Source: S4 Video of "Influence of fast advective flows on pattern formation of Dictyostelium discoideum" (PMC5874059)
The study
Starved Dictyostelium amoebae signal to each other with secreted cAMP. The authors let them settle in a microfluidic channel (2 mm wide, 50 mm long, about 0.1 mm high) and pump buffer through at different speeds. The flow carries extracellular cAMP downstream but does not detach the cells. Experiments are compared with simulations.

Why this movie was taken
It is one of a series at different flow speeds, here 10 mm/min. Cells are AX2-214, with no fluorescent marker. The channel is seen from above; from the described setup, flow should run left to right (no arrow is shown). Top row: original dark-field images. Middle: each image minus the one taken 1 min earlier, band-pass filtered; brightness reflects cell-shape changes, an indirect readout of cAMP (light: elongated cells, high cAMP; dark: round cells, low cAMP). Bottom: local phase of that signal, colour scale -π to π. One image every 20 s; clock in h:min since starvation began, 4:10 to 6:23. Scale bar 2 mm.

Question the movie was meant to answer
Under this flow, does organised signalling activity appear in the cell layer, and if so, with what shape, direction and timing?

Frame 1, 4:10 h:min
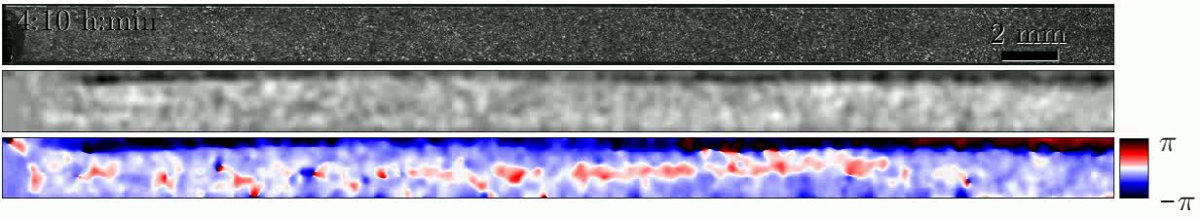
Starved Dictyostelium amoebae, spread as a lawn on the channel floor, are at the stage when they normally begin to signal to one another. In this species, cAMP binding to the receptor cAR1 activates the adenylyl cyclase ACA. The cell makes and secretes more cAMP, then adapts, while secreted phosphodiesterase clears the signal so the cell can recover. In still layers this relay carries waves at a few tenths of a millimetre per minute, repeating every several minutes, and cells elongate as each wave passes. Here buffer moving at 10 mm/min sweeps cAMP downstream far faster than that, while the cells stay attached. The experiment asks whether relay survives when each cell is rinsed of its own signal but fed by its upstream neighbours.

At 4:10 the cells coat the whole channel fairly evenly, with no streams or mounds, so aggregation has not begun. Some coordination already exists. Most of the lawn shares nearly one phase close to the elongating state, with only small patches on either side of it, whereas cells of this age in the companion movie without flow show random phases. A narrow strip of cells along one side wall is rounding instead, over most of the channel length. The strip may be the tail of an earlier pulse that has just reached that wall, although an edge effect is possible. No band yet crosses the lawn itself, and shape changes there are weak, so how strongly these cells are signalling is still uncertain.

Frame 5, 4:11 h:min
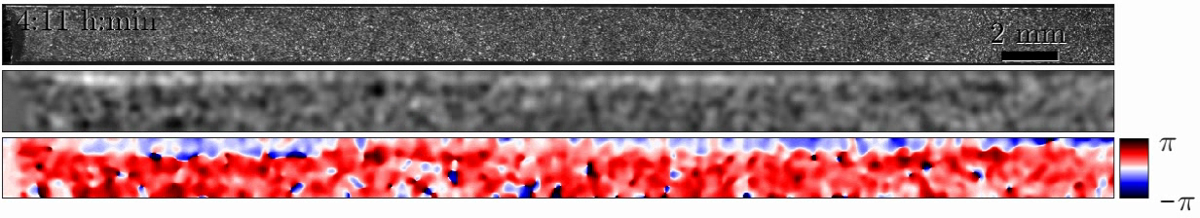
Cells along one side wall and cells of the main lawn are at opposite stages of their activity cycle, so at least the wall strip is really changing shape. Over about 80 s the main lawn shifts from elongating toward rounding almost everywhere at once, while the wall strip turns from rounding to elongating. The lawn's phase advances by about a quarter of a cycle, which would imply a period of 5–6 min, close to known *Dictyostelium* pulsing (about 6 min; PMC10865387). The strip behaves less like a fixed edge effect and more like the end of an earlier pulse, one step behind the lawn.

The lawn's change is harder to read. Its phase is nearly the same from inlet to far end, yet a signal carried at 10 mm/min would need about 4 min, most of a cycle, to cover the visible 40 mm. Flow-carried cAMP therefore does not explain this uniformity. Either the cells are recovering together between pulses, or the shift follows overall brightness, which varies by 10–20% at this time and by itself would not drive lawn and strip in opposite directions. A travelling band would settle whether the lawn is signalling.

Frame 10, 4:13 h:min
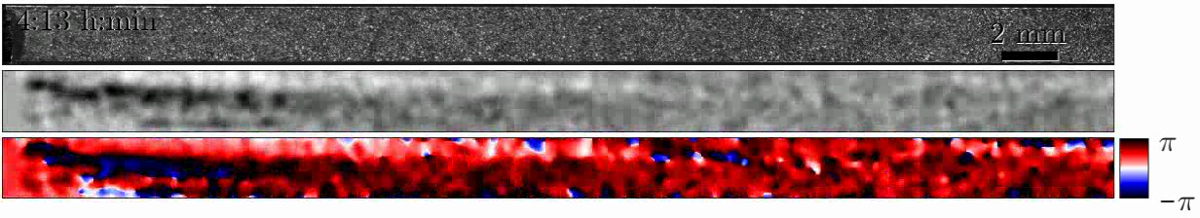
The starved cells are now organising their signalling into a narrow band stretched along the flow, strongest in the upstream part of the channel. Over about 100 s, rounding of the cells concentrates into a streak several millimetres long, starting near the inlet and slanting slightly away from one side wall, beside a strip of elongating cells. Downstream, the response stays weak and its phase advances everywhere at much the same rate.

Advection probably stretches each cAMP pulse lengthwise, while diffusion and relay work across the channel. The phase passes the maximum-rounding point in the streak, while the wall strip has only just passed peak elongation. The strip therefore lags the lawn, as expected if each pulse reaches that wall last. It is too early to measure how fast the signal moves sideways.

The lawn's phase advances more slowly than at 4:11, so no period can be trusted yet. A localised streak with a direction is evidence for signalling that a change of lighting alone could not produce, but a full repeat is still needed.

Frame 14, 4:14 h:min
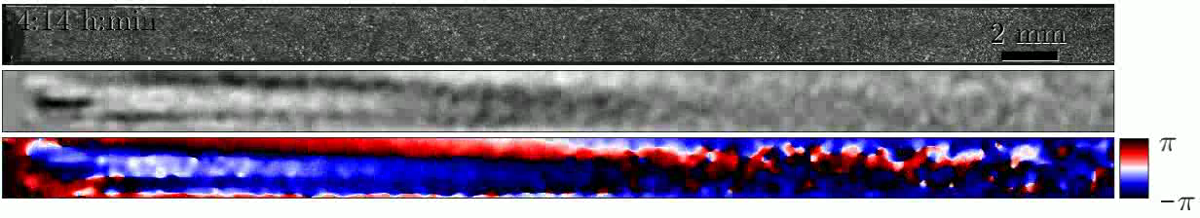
The cells now send an organised signal that advection carries downstream while relay spreads it sideways. In the upstream mid-channel, where cells were rounding at 4:13, they now read as elongating again. This is more likely recovery after the pulse, or the echo that a 1-min subtraction gives, than a second pulse so soon. Rounding moves outward from this core. Toward the side wall with the lagging strip, the band shifts about 0.4 mm in 80 s, near 0.3 mm/min, which is typical of cAMP relay in still layers. The band near the opposite wall barely moves.

Along the channel, the leading end of the rounding zone advances at roughly 10 mm/min, close to the flow speed, so carried cAMP probably sets the downstream timing. The result is a long wave stretched along the flow, while the far-downstream cells stay weakly coordinated.

Sideways propagation is therefore supported on one side. The core's phase has advanced most of a cycle since 4:10, which hints at a period near 5 min, though one cycle is too little to settle it. The lawn remains unaggregated.

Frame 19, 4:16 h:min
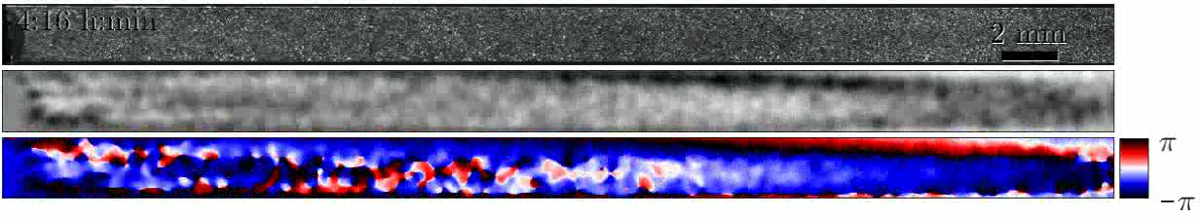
The cells are passing one long pulse down the channel at the speed of the buffer. The slanted rounding band near the lagging wall and the front of coherent phase both advance about 17 mm in 100 s, or 10 mm/min. Secreted cAMP is probably carried along and renewed by the attached cells it reaches. Far-downstream cells, which were weakly coordinated at 4:14, were simply awaiting this pulse.

At one mid-channel site, the core rounds first and then rounding reaches the lagging wall, shifting at about 0.4 mm/min, as expected for relay. In so shallow a channel, slower flow should affect only a thin layer at the wall, so it cannot easily explain this broad slant.

Behind the pulse, upstream shape changes fade and the phase fragments, probably because recovering cells respond little. The lagging wall rounds again about 5–6 min after its strip was last rounding at 4:10, a first sign of repetition, but a full repeat of a whole band is still missing.

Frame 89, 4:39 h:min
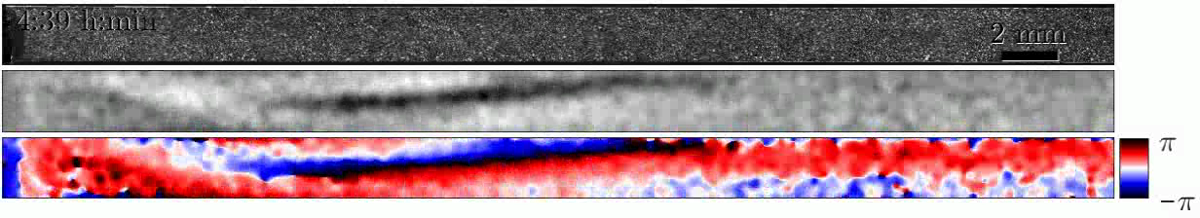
The cells now repeat their cAMP signal rhythmically: one long rounding band sweeps to the side wall, and about 6 min after its mid-channel position a second reaches a similar place. That supplies the full repeat I wanted.

The wave's sideways direction has changed since 4:16. At about 4:18 rounding lay near both walls and closed toward mid-channel. From about 4:25 the wall I called lagging leads: rounding starts near the inlet beside it and crosses toward the opposite wall, at about 0.3 mm/min in the first band and nearer 0.5 mm/min in the second, a usual relay speed or a little above. The new pulse's leading end runs downstream at roughly 6–8 mm/min, somewhat slower than the nominal flow, so the band slants because downstream cells start later. Advection probably stretches a pulse born upstream while each cell relays and then adapts. Cells at the inlet, rinsed with cAMP-free buffer, may set the rhythm, but the initiating cells are not resolved.

This pulse has already left the first several millimetres, where shape changes are weak, unlike the previous band that reached back nearly to the inlet. The lawn remains unaggregated.

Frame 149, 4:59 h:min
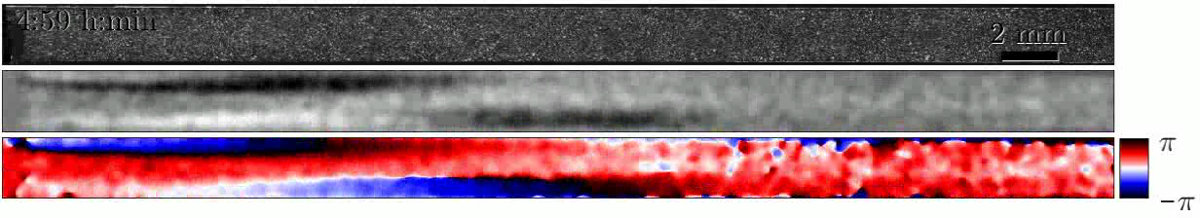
The cells again launch pulses from beside both side walls, as they did briefly at 4:18, and this pair crosses the channel to meet at the midline. About 6 min before this frame, two long rounding bands lay near opposite walls in the upstream half. They closed at about 0.3–0.4 mm/min each, a normal relay speed, and merged along the midline. In the upstream half the merged band then faded, leaving a short remnant by the inlet, while its downstream part ran on, lying roughly 25–35 mm from the inlet by 4:56. Neither band passed through the other, as expected if each leaves adapted, refractory cells behind it.

The next pair was not simultaneous: the wall that lagged at 4:39 fired roughly a minute first, and its band has already travelled downstream at near flow speed, leaving the inlet. The other wall's band still reaches back there. Similar patterns recur after about 5–6 min.

Although slow flow spans only a thin layer at each wall, that layer probably retains enough cAMP to start pulses, with relay carrying them inward. Downstream activity is weaker than upstream, and the lawn remains unaggregated.

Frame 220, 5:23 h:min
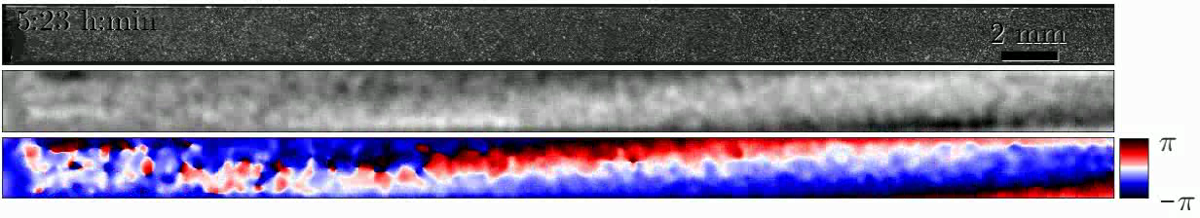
The starved cells are still pulsing, but over these minutes they changed both where a pulse starts and how far the flow stretches it. After 4:59 the band beside the 4:39 leading wall crossed the whole channel, reaching the other side by about 5:03. At about 5:12 a core of cells near the inlet in mid-channel rounded, and from 5:13 to 5:16 rounding spread outward from it as a closed, blunt arc. The arms moved toward both walls at about 0.3 mm/min, a normal relay speed, while the tip advanced at only about 2 mm/min. A second arc some 20 mm downstream slowed to much the same speed at the same time. One shared slowdown in two separate waves suggests that the buffer itself slowed for a few minutes, although the movie does not report flow; the companion run at 5 mm/min also has waves with blunter ends.

At about 5:18 the 4:39 leader fires alone. Its rounding band reaches the opposite wall in about 2 min, and its slanted leading edge runs downstream at about 10 mm/min again. The crossing, roughly 0.8–0.9 mm/min, is faster than before. Advection sweeping the slanted band past each site probably adds to relay, though cells may also be firing almost together.

By 5:23 the band keeps a coherent phase to the far downstream end. Upstream cells, probably recovering, are weak and disordered. A new rounding patch by the leading wall at the inlet follows a similar one by about 5 min, supporting a 5–6 min rhythm. The lawn remains unaggregated.

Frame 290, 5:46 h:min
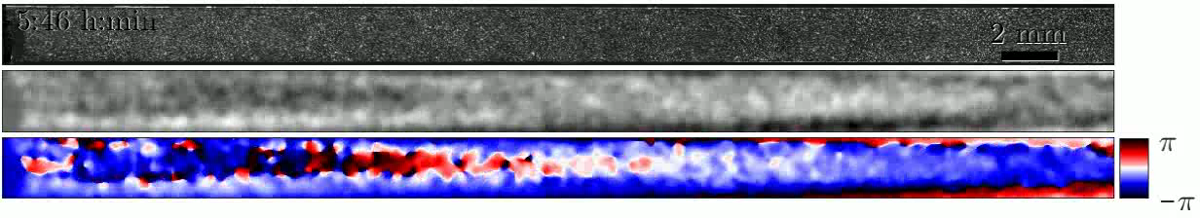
The cells now start their pulse in mid-channel near the inlet and relay it outward to both walls, as they did at 5:13. The change followed an interruption. A pulse launched beside the 4:39 leading wall at 5:23 ran about 20 mm at first, but between roughly 5:27 and 5:30 its leading end nearly stopped about 22–23 mm downstream, so the carried signal probably stalled with the buffer. The same wall launched another pulse at about 5:30, which travelled normally. From 5:37, pulses begin in the channel itself, slightly nearer that wall.

At about 5:42 a small core of cells rounds there again. Over the next 3 min its tip runs downstream at roughly 10 mm/min, near flow speed. Behind the tip the core elongates again, leaving two rounding bands that separate toward the walls in a narrow wedge. The band toward the wall opposite the 4:39 leader is stronger and moves sideways at about 0.5 mm/min, slower than the 5:18 crossing. Advection plus sideways relay would give such a wedge.

Neither wall is therefore a fixed source. Perhaps whichever inlet cells recover first start each pulse.

Downstream, disordered cells regain a common phase as the pulse arrives, and by 5:46 rounding there lines the opposite wall, as it did just over 5 min earlier. This supports the 5–6 min rhythm. The lawn remains unaggregated.

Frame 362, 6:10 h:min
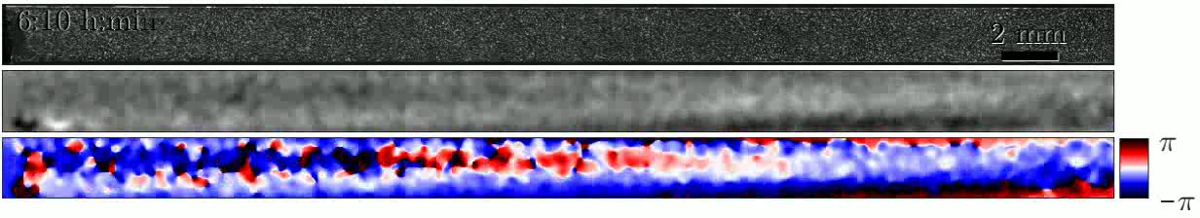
The starved cells have kept the outward pattern seen at 5:42. Pulses start near the inlet in mid-channel, slightly closer to the wall that led at 4:39, at about 5:48, 5:54, 6:00 and 6:06, and relay toward both walls. The starts are about 6 min apart, so I now favour a 6-min rhythm, and their common place suggests a persistent source, though its initiating cells remain unresolved.

The lengthwise advance was not steady. At 6:00 two small round groups of rounding cells near the inlet stayed almost unstretched for about a minute. Then, within about 40 s, a mid-channel streak of cells rounded as far as 24 mm downstream, ending at a sharp edge that did not move on. Similar jumps followed the 5:48 and 5:54 starts. Relay cannot do this, nor can steady flow at 10 mm/min. Probably the buffer paused and then surged, carrying cAMP to all these cells at once, but the movie does not report flow. The 6:06 pulse behaves normally again, its tip running at about 10 mm/min.

Before that start the lawn is quiet and nearly in phase, perhaps because cells have recovered excitability, although phase means little in so weak a signal. Near the inlet the core then re-elongates while rounding crosses to the farther wall at roughly 0.5 mm/min, much as at 5:42. By 6:10 rounding lines that wall far downstream. The lawn still shows no streams or mounds, even though signalling is well organised.

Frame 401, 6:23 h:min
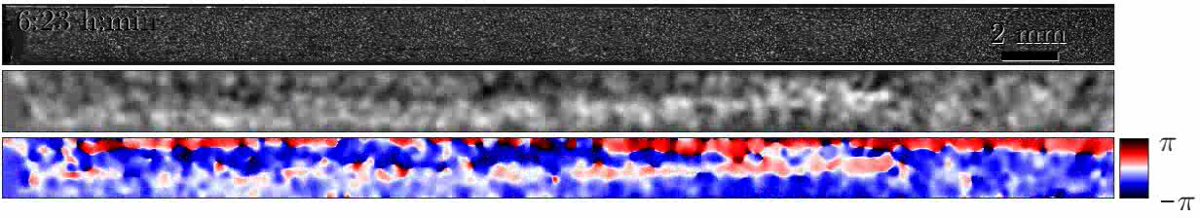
The starved cells still fire from near the inlet. A pulse begins there at about 6:12, and by 6:14 its two rounding bands reach about 30 mm downstream, converging to a point in mid-channel. The next begins at about 6:17–6:18, when small groups nearer the wall that led at 4:39 round up. These starts, about 6 and then 5–6 min apart, continue the rhythm. By 6:19–6:20 the cells behind the last groups are elongating while rounding lines the opposite wall near the inlet, a crossing of roughly 0.3–0.4 mm/min, slower than at 6:06 and back at ordinary relay speed. The recurring off-centre start supports a persistent inlet source, probably cells that recover first.

By 6:22 the band has left the inlet and lies along the opposite wall from about 8 to 24 mm downstream, so carried cAMP still stretches it. By 6:23 it has broken up, and unlike the 6:10 pulse it is not clearly seen reaching the far end. Farther downstream, an elongation-like patch stays put for 2–3 min, so it is not an advected pulse and may be local or an imaging effect.

More than two hours of signalling have produced no streams or mounds here. The layer may simply be too young: in a companion run at the same flow speed, streams lying along the flow become obvious only at about 7 h, so this flow does not prevent aggregation.

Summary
Starved *Dictyostelium* cells relay cAMP, then adapt and recover, while the flow carries their secreted signal past cells that stay attached. At 4:10–4:11 most of the lawn already shared one phase, but the signal was weak. By 4:14–4:16 a long rounding band was running downstream at about 10 mm/min, near flow speed, while spreading sideways at 0.3–0.4 mm/min, a normal relay speed. Advection therefore probably sets the lengthwise timing, and relay with diffusion the crosswise timing.

Pulses repeated every 5–6 min or so, with single intervals up to nearly 7 min. The kymograph, taken across the channel far downstream, shows roughly twenty-odd cycles over 133 min.

The crosswise direction changed: outward from mid-channel at 4:14, from both walls at about 4:18, from one wall from 4:25 to 4:39, from both walls at 4:53–4:59, outward at 5:13, from one wall at 5:18–5:30, and outward from near the inlet, slightly off-centre, from 5:37 to the end. The lengthwise advance also changed. It fell to about 2 mm/min at 5:13–5:16 in two waves at once, nearly stopped about 22 mm downstream at 5:27–5:30, and jumped 15–20 mm within a minute at 5:48, 5:55 and 6:01. The buffer probably paused and surged at these times. No streams or mounds appeared.

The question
Yes: organised signalling appears. Its shape is a band or narrow wedge stretched over many millimetres along the flow and often slanted across the channel, usually starting near the inlet. Its leading end mostly runs downstream at 6–10 mm/min, apart from the slow spells and jumps, while it crosses sideways at 0.3–0.9 mm/min, repeating about every 5–6 min. The clearest frames are 4:14–4:16, 4:32–4:39 and 5:13–5:16, with 5:42–5:46 and 6:06–6:10 as later examples; the kymograph supplies the repeats.

The movie answers the question clearly for shape, downstream direction and rhythm, but only partly for origin and crosswise direction. cAMP is inferred from cell shape, and phase can look ordered where activity is weak. This run alone cannot show that flow causes the pattern. The companion movies support it: without flow, cells have random phases at 4:10 and later make small curved fronts and spirals, whereas runs at 5 and 15 mm/min also give bands stretched along the flow.

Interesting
1. The starting side switches between walls and mid-channel. Several groups of inlet cells may compete, with the first to recover leading each pulse. The switching is fairly certain, the cause is not. A cAMP reporter such as Flamindo2 or Epac1-camps, imaged at the inlet, could identify the initiating cells; brief local cAMP pulses could test whether they reset the rhythm.

2. Waves slow, stall and jump along the channel. I am confident of the changes because separate waves slow together and sharp edges stand still, but flow was not recorded, so an uneven pump is a guess. Tracer beads or a flow sensor would test it. If confirmed, these episodes are useful: when flow slackens, pulses become blunt arcs or round spots, as relay alone would make.

3. After a pulse leaves, cells in the first millimetres often show weak, disordered shape changes. They may be refractory, or too thoroughly rinsed to relay. I am moderately sure of the pattern, and unsure of the cause. Adding cAMP upstream at different delays would separate the two: refractory cells should ignore early doses, rinsed cells should respond.

4. Cells pulse for over two hours without visible streams, though small clusters could escape this magnification. They may simply be too young: in a companion run at the same flow, streams along the flow are obvious by about 7:13 and dense aggregates follow. Flow therefore does not block gathering, but may delay or align it. Matched long runs with and without flow, tracking individual cells, would test this.

